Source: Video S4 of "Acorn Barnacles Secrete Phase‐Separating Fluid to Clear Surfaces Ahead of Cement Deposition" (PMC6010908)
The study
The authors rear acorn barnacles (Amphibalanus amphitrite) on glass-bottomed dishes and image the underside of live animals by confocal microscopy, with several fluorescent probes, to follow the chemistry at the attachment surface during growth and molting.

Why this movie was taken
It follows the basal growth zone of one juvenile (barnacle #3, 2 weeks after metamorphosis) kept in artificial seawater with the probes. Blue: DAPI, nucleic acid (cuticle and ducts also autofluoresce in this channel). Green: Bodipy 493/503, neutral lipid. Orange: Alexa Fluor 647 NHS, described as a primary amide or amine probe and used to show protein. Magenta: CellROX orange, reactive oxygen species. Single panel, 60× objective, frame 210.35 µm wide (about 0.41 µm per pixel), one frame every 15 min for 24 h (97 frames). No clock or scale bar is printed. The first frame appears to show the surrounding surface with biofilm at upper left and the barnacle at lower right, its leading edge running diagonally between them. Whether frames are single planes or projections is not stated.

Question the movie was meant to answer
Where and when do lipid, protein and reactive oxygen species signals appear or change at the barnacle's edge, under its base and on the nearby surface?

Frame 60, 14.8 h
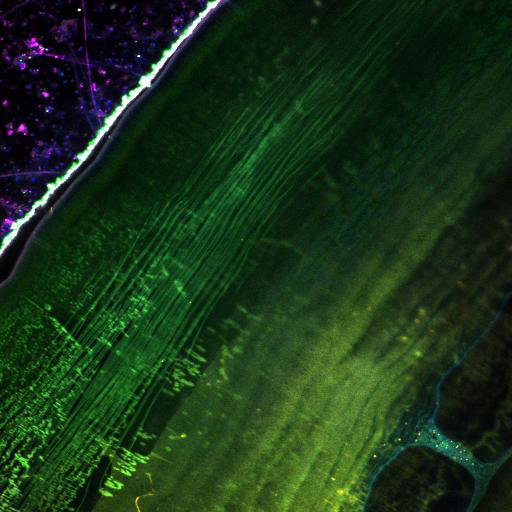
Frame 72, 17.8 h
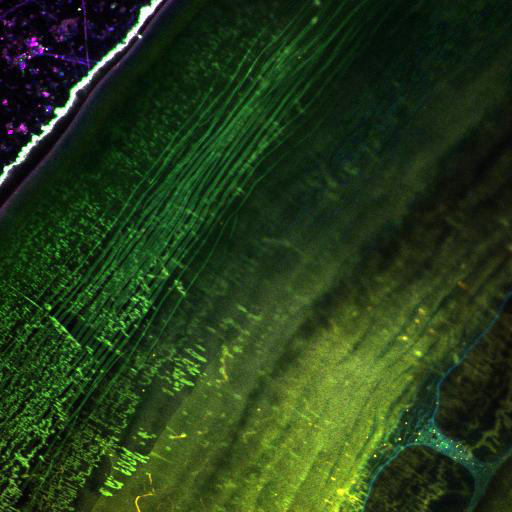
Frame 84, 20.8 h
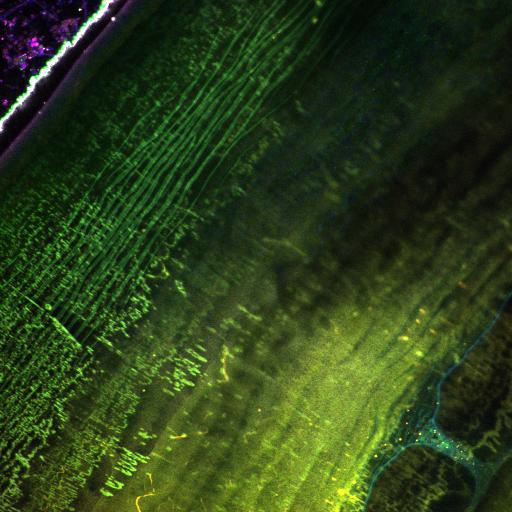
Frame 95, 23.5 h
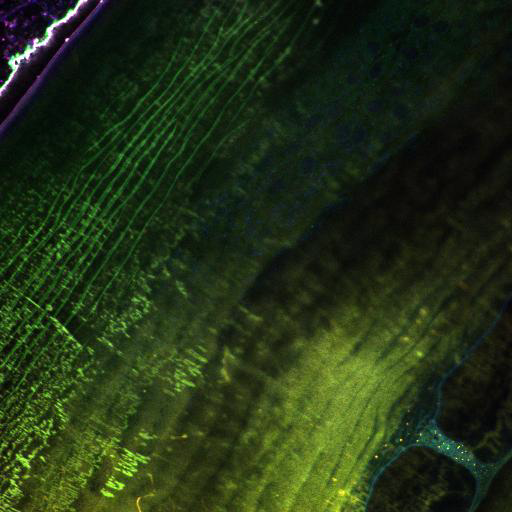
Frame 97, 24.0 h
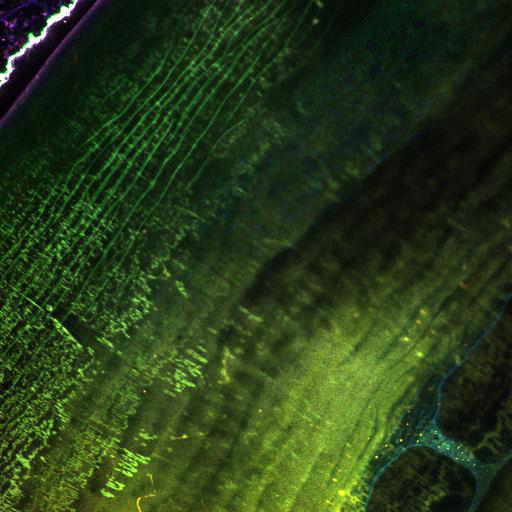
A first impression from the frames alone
The travelling dark-zone border comes to rest along the inner side of a lipid deposit row visible since about 2.8 h. Seen: the border moves outward from 14.8 h. By about 22.5-24 h much of it lies beside the old clustered deposits and the long transverse streak, which have not moved. Earlier, at 5.2 h, that same streak lay between two sharp-edged unstained patches. Inference: bonded lipid-rich deposits may pin the edge of a separating layer or fluid pocket, acting as crack stoppers under the base. The notes link the stop to slower growth; local pinning is a different explanation.

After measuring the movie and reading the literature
Dark front under barnacle pauses, later moves on
In one young barnacle, a dark front creeping outward under the base paused just inside a row of fixed fatty deposits, and a later recording of part of the same spot shows a dark front moving out beyond that row, so the deposits are unlikely to be what holds it.

As a barnacle grows, its base spreads over the glass and its cuticle slides outward, leaving lipid and protein streaks fixed to the surface. In Video S4 a zone that has lost Bodipy and NHS signal spreads outward behind the moving cuticle fibres. The first reader saw its border rest along an old deposit row and proposed that bonded deposits pin it like crack stoppers. Everything below is one barnacle and one site, and no height, interference or mineral image exists to test cause.

The rest is real. The border travels 43 µm between frames 59 and 86, about 6.4 µm/h, then stops at frames 87-90 over most of its length. Drift is at most about 1.3 px; the apparent start near 14.8 h coincides with a change of imaged layer and is not an onset.

Pinning is not supported as the cause. The resting line is almost straight, SD 1.2 µm over about 82 µm, and lies about 4 µm inside the deposit belt. It rests at the same level where there is no deposit, and 62% of laterally shifted copies fit the deposits as well or better. Local stop position is unrelated to deposit load (r=0.07). Two results lean the other way: at the long streak the border lagged by up to an hour, and pooled lag on the heaviest deposits is about 1.9 SD above its null. Weak local drag remains possible.

Video S5 continues part of the same field: patches register onto S4 frame 97 with correlations up to 0.95, and the outer secretion line joins up (v=447 and 451). It covers only the left part of the stop line. There a step passes v=130 at frames 21-24 in 6 of 6 measurable columns, and a dark front passes v=142 in 3 of 7 columns and v=148-208 in 4 of 7, by frame 56, at about 4 µm/h. At v=136 no column gives a fitting arrival, so one continuous front is likely but not shown; a second front has about 30%. The deposit cluster at u=45-130 was never seen again.

Growth slowing alone is also insufficient: fibres slowed before the stop, but edge and fibres kept moving while the border rested. The best reading, about 65%, is a pause of an internal front that later moves on, around a fibre rearrangement that looks like ecdysis. That it is the base-plate front, named in Fig 2c, is inference. The paper describes streaks, tearing and base-plate front but not this border. PMC4159999 was not opened and may describe this growth step.

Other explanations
1. DEPOSIT PINNING as the cause of the stop, about 10%. For: belt-level coincidence, about 4 µm; streak lag up to 1 h; pooled lag about 1.9 SD above null. Against: no deposit-level match, stops in gaps, a dark front later beyond the row. Weak local drag at the one streak: about 35%; ripples of similar size occur elsewhere in the arrival map.

2. FIXED AGE OR STRUCTURE BOUNDARY (tear line or ecdysial line where the belt begins), about 30% as a contributor. For: straight line; coincides with the outer rim of the unstained patch at u<-10. Against: not parallel to the leading edge at 0-4 h. Later passage in S5 argues only against a permanent boundary.

3. GLOBAL GROWTH STOP as the whole explanation, about 10%. For: fibres slow from about 3 px/frame (frames 69-77) to 1.0-1.3 (frames 84-88), before the stop. Against: edge keeps moving at about 2-2.5 px/frame and fibres return to 1.5-2 while the border rests.

4. FOCUS, DISPLAY or DRIFT ARTEFACT, about 7%. For: imaged layer changes at frames 58-61 (mean red 39.7 to 25.5), so the apparent start is unreliable. Against: steady travel, small drift, frame-by-frame normalisation.

5. SECOND, SEPARATE FRONT in S5, about 30%. For: the missing arrivals at v=136. Even so, a front of this kind appears beyond the row; but it then would not prove that the first one crossed.

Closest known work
- PMC6010908 (source, opened): nearest paper opened. Same: animal, movie, fixed streaks from cuticle slip, torn old cuticle, base-plate front named in Fig 2c. What is left as new: only the tracked travel, pause and later advance of the dark border, in one animal.
- PMC11293433 (opened, passages): reviews cyclic growth of the base, old cuticle stretched and degraded as new cuticle forms, annuli over several cycles, biomineralization set back from the leading edge. Differs: no live tracking of a front or deposits.
- PMC4619306 (opened, passages): ecdysal lines under the base, adhesion in step with the molt cycle. Differs: no imaging of this front.
- PMC4159999 (Burden 2014, base-plate growth in time and space): seen only as a reference, not opened; probably the closest and the main unread risk to novelty.
- PMC5703941 (snippet only, not opened): crack pinning by interface heterogeneities in copper/epoxy joints.
- Seven searches gave no live front pinned by barnacle deposits.

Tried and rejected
- Whole-template registration of S5 to S4 gave only r=0.21; patch-wise matching gave up to 0.95 at one offset.
- The step tracker sticks to static deposits for u<-80, and before frame 67 at u=-70 to -50; the arrival map was used for deposit tests.
- Dwell time on strictly segmented deposits: -0.03, null 0.00 ± 0.05, but only 147 pixels and 4 deposits, so uninformative. The soft-load test replaced it and shows the streak lag.
- White-line tracking in S5 fails after about frame 26.
- The deposit threshold misses faint deposits, so the 31% and 5% figures depend on it.
- S5 arrivals at v=136 (frames 4-9) do not fit one continuous advance.
- Pause length is a minimum because the S4-S5 gap is unknown.
- Not run: deposit-level test in S5, measured search for the front in S1, S2, S3 and S7, interference or mineral imaging.

